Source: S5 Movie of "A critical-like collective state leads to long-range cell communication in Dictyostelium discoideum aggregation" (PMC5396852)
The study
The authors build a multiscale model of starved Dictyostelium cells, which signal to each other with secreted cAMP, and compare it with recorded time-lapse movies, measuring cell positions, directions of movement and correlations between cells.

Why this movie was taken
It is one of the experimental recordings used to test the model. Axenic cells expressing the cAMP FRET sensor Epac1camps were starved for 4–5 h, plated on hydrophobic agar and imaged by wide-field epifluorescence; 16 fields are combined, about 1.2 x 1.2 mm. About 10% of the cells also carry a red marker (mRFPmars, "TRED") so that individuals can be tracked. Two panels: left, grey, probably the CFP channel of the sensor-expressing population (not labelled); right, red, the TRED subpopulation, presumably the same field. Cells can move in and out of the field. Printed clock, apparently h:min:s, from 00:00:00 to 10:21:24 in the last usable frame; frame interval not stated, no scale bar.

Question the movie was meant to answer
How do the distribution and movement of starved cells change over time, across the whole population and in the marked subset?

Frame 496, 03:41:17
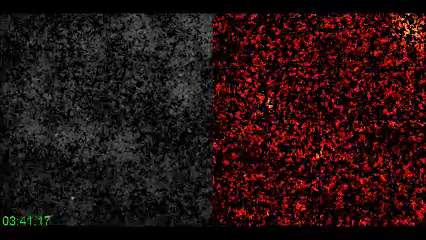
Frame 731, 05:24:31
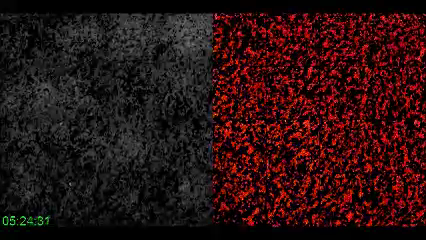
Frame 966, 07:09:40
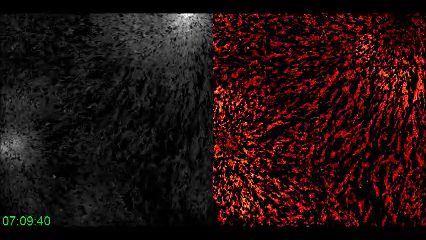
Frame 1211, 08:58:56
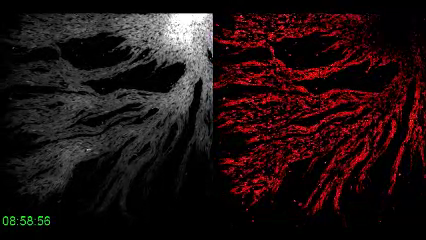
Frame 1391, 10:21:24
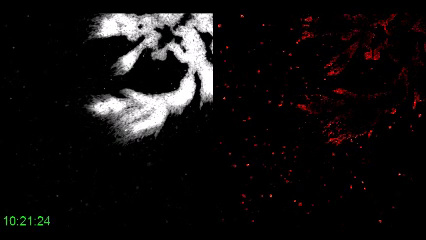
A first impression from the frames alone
Arms fill up at their outer ends while the original core hollows out, instead of draining into one mound. Seen: at 08:58 the densest, brightest crowd is the corner core. By 10:03–10:21 gaps open through that core, and the kymograph line through it goes dark at its inner end. Meanwhile the outer parts of at least two arms swell into bright bulbs. Simple drainage would leave the tails thinnest and the core fullest. Established: in other work, secreted counting factor and weakened adhesion break streams into smaller groups and limit aggregate size. Inference: the arms may already be turning into separate local centres, which would fit the separate masses reported for about 12:00–12:40. Alternatively, the true centre lies beyond the border and the bulbs are queues of cells.

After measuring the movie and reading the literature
Amoeba streams slow and break into separate mounds
Late in aggregation, cells on four tracks along the streams slowed to a near stop short of the old crowded corner, whose dense sheet tore open, and the connected mass split into about six lasting mounds, two of them made wholly from outer stream ends.

What could not be tested comes first. No tool here shows whether a swollen stream end became a signalling centre: waves fade from the right panel after about frame 1100, and the paper's own FRET trace no longer shows clear oscillations after about 500 min. Single cells were not tracked, and counting factor, adhesion and tension were not measured. There is one experimental field.

The observation itself is real. Three of three bulbs brightened about two to three times before any of their pixels clipped, while isolated cells kept a steady brightness. From about frame 1250 several holes opened and merged in the dense corner sheet. The file runs on to 15:21, and the single connected mass becomes six that persist.

The test of the main rival, a queue heading out of the field, came out mostly but not wholly against it. On four of four tracks cells slow from the outer end inward, and by frame 1400 the innermost point is almost still. On two tracks, however, some cells still moved inward past the swelling until about frame 1370. Summed brightness of three of three arms was flat to frame 1361 and then fell; clipping explains part of this, but not clearly the halving in the middle arm. Two of four outer ends became isolated mounds; the other two stayed joined to material further in. I had first described a sharp stop line moving 180 µm outward. A finer measurement shows a gradual slope, so that description is withdrawn. The slow zone spreads outward on four of four tracks after about frame 1280, steadily throughout on only one, and cells everywhere are slowing at the time.

The best reading is ordinary break-up of late streams into several mounds, about 85% likely. The nearest paper opened, PMC6592521, says that broken streams stop feeding the original aggregate, that mounds can form from a broken stream, and that axenic wild-type streams begin to break at 10 h. The source paper prints the before and after images of this field and plots the fall in mean cell speed over the same period, without describing the break-up in the passages read. Its 500-cell wild-type simulation ends as one aggregate with two remnants, at a much smaller scale.

What remains is modest: the order of slowing along the streams and the opening of the first crowd, in one field. Where the core's cells went is unknown; the core touches the open border.

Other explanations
1. Queues passing through to a centre outside the field: about 10%. For: inward movement persists on 2 of 4 tracks to about frame 1370, arm brightness falls later, and the core touches the open top border. Against: inner ends of the top and middle arms are nearly still, 4 of 4 tracks slow to 0.1 px or less at the inner end by 1400, and the pieces separate and persist.

2. Display saturation or gain: about 2% as the whole cause. For: heavy clipping after 1361. Against: 3 of 3 bulbs rise before clipping, and isolated-cell peaks are steady.

3. Mechanical tearing of a stalled sheet against new signalling centres, as the mechanism inside the best explanation: cannot be decided. Holes open and strands snap, but neither tension nor late waves are measured.

4. Focus change as the core thickens: may contribute to its dimming, but would not make sharp-edged holes.

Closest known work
PMC6592521 (opened) is nearest. It states that counting factor leads streams to break so that they no longer feed the original aggregate, and that mounds can also develop from a broken large stream or aggregate; AX2 streams begin to break at 10 h. Same: break-up into separate mounds in axenic cells. Different: no speed profile along a stream in the passages read, and its subject is a tert mutant. Left as new: only the order of slowing along the stream and the opening of the core, in one field.

PMC6478855 (opened, passages): cAMP waves persist in streams and mounds with an Epac1 sensor; break-up is not treated in the passages read.

PMC3341216, PMC5541345 (abstracts only): aggregate-size regulators. PMC6408547 (abstract only): centres arising in dense areas of a model, not tested here.

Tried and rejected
The sharp stall line was withdrawn after sub-pixel measurement over two frame steps showed a gradual slope. A first velocity script gave no output and was rewritten. Frozen or fixed-pattern texture as the cause of low speed was rejected: texture decorrelates over 60-80 frames and few pixels are identical between frames; a synthetic 1-px shift was recovered. Brightness as a measure of cell mass was abandoned after frame 1361: clipping, thickness and open borders. Finding wave centres at the bulbs failed because waves in the right panel fade after about frame 1100. A search for hole formation in Dictyostelium sheets found no relevant paper.

